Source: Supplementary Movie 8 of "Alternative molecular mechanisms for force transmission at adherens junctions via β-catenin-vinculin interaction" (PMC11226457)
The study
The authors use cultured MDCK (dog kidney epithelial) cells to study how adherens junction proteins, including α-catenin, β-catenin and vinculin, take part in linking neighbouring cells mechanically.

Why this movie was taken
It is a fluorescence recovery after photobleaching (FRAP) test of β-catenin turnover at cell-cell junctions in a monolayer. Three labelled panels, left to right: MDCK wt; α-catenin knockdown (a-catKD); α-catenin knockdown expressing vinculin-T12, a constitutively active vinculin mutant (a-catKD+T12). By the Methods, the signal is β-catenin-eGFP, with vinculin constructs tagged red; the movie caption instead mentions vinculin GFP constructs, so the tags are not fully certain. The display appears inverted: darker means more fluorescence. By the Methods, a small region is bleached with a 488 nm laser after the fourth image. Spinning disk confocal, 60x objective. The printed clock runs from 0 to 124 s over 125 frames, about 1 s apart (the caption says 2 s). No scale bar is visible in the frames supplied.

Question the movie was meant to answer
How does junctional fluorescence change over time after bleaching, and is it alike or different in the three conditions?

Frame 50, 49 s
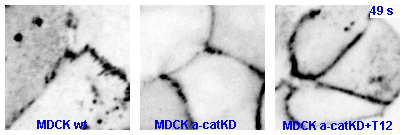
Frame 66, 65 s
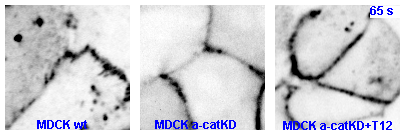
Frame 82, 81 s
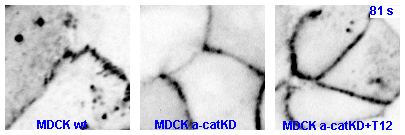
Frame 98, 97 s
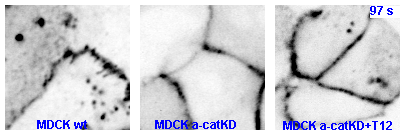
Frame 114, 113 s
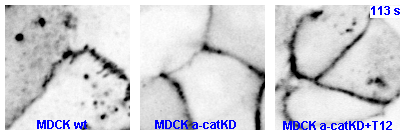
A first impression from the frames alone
A forked β-catenin cluster closes into one strand, slides into the gap, and the contact behind it kinks. Just after the bleach the surviving end has two prongs. From about 50 s the prongs draw together, and by about 116 s they form nearly one line whose tip has advanced into the gap. Over the same period the stretch back to the vertex thins, becomes beaded and develops a corner by about 95 s. Sliding was noted earlier, but the closing of the fork and the corner form one coordinated rearrangement. Inference: two membrane folds or overlapping cadherin plaques may zip together while a local pull bends the contact. This means that refilling here is partly structural, so a fixed FRAP region would mix movement with exchange.

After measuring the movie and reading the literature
Junction patch slides toward bleached gap and bends
In the only normal kidney-cell contact shown, a forked patch of junction protein slides about one micrometre into the bleached spot as the contact behind it bends, so part of the returning light there is movement; whether the fork truly closes is less certain.

What cannot be tested comes first. There is one wild-type field, one plane, and no actin, myosin or membrane marker, so cause and repetition are open. A further check also went against part of the finding.

The wild-type contact ends, beside the bleached gap, in a two-armed beta-catenin patch that already exists before the bleach. In this 1 of 1 contact the patch slides into the gap: its edge advances 5.75 px by frame 121, about 1.15 µm at a scale inferred from Fig. 4f, mostly between 50 and 110 s. Bands inside it shift too, while vertex and vesicles do not, and panel drift is at most 0.65 px. The contact behind bends from nearly straight to about 38 degrees, passing 33 by frame 90. Both statements stand.

The closing fork is weaker. Measured at a set distance behind the moving tip, the ridges go from 5.5 px apart to unresolved by about frame 103, and this survives a clipping test for saturation. Measured at fixed image rows, two peaks remain to frame 121 and approach by only 1-1.75 px, while the left one dims nearly in place. So most of the apparent closure is the patch sliding past a fading remnant and the right arm settling in line behind the tip. Zipping of membrane folds is not needed. Thinning is mainly an early drop, with strand signal roughly conserved afterwards.

Unbleached contacts also shift their bands by roughly 1-4 px, though that tracker is noisy, and T12 contacts also become more bent. Ordinary remodelling is therefore the best explanation, rather than a special coordinated event. A local focus change remains possible; field-wide sharpness is steady.

The FRAP warning is sound but local. Where the patch intrudes, apparent recovery reaches 0.75; mid-gap it is 0.38; a strip across the whole gap gives 0.48. A wide fixed region would thus read about 0.1 too high here, and a small central region would hardly be affected. The Methods use the average inside the bleached spot, and no motion correction is mentioned in the passages read. Two of six bleached edges move clearly inward, both in this field. Since the bias raises wild-type recovery, already the lowest group, this contact does not undermine the published ordering.

The paper prints these frames in Fig. 4f without comment. Lateral movement of junction patches after bleaching is known in fly, and merging or displaced junctions in endothelium. What is left as new is one more example.

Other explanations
1. Fork closing is mainly sliding plus fading of the left prong, not zipping: about 0.65, now favoured for that part. For: fixed-row peaks persist, left peak dims in place. Against: 1-1.75 px of real convergence, and the pair narrows in the moving frame under clipping.
2. Local focus change or tilt: about 0.2. For: no z-stack; left prong dims. Against: sharpness steady in vesicles (0.181-0.191), right contact (0.146-0.166) and strand (0.18-0.20). Not excluded locally.
3. Drift: under 0.03.
4. Edge advance from exchange alone: under 0.1; internal bands translate. Exchange does affect edges: both KD edges apparently retreat about 2.75 px.
5. Laser effect: about 0.1. Most motion begins about 45 s after the bleach, and unbleached contacts also move. No unbleached wild-type movie.

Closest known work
Nearest opened: PMC3817131, fly amnioserosa FRAP and inverse FRAP with Arm/E-cadherin-GFP. Same: unbleached junction patches shift laterally along contacts; actomyosin proposed; cites actin-dependent cadherin puncta flow (Kametani & Takeichi 2007, seen only as a citation). Differs: fly, elongating contacts, no fork or corner. Left as new: only the example, a forked patch in one MDCK contact entering its own bleached gap.
PMC6119192 (opened): zebrafish endothelial double junctions, the old one pulled forward and merging. Same: two junction lines become one. Differs: ZO-1, lamellipodium-driven, no bleach.
PMC4947187 (opened): endothelial focal adherens junctions displace under unbalanced pulling. Differs: cell type and junction type.
PMC4457789 (abstract only): contact lines should move unless partner stresses match.
PMC9536589 (abstract only): directed transport breaks classical FRAP analysis; filaments.

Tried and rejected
- Tip-frame separation as proof of full closure: weakened by fixed-row profiles, where two peaks persist. An earlier row-averaged measure also still found two ridges at frame 125 (4.25 early, up to about 5, then 3.65 px).
- 'Contact behind thins progressively': not supported.
- Kink as unusual: of 5 contacts, ridge scatter rose in the bleached wild-type arm (0.73 to 1.0) and also in two unbleached/other T12 contacts (0.22 to 0.52; 0.18 to 0.34); the right wild-type contact straightened (0.88 to 0.44) and the KD contact changed little. Bending is therefore not special to this arm.
- Edges, all six: wild type +5.75 and about +2.75 px into the gap; KD both about 2.75 px away; T12 lower 0.75 away; T12 upper within 1 px until frame 111, then an abrupt 5 px jump at 121 that looks like threshold failure as the gap fills. n=1 field per genotype: no genotype claim.
- Centroid tracks of the upper bead and late second prong jumped; discarded.
- Movie 7 as control: unsuitable.
- Recovery values come from an inverted, partly saturated display movie and are illustrative.

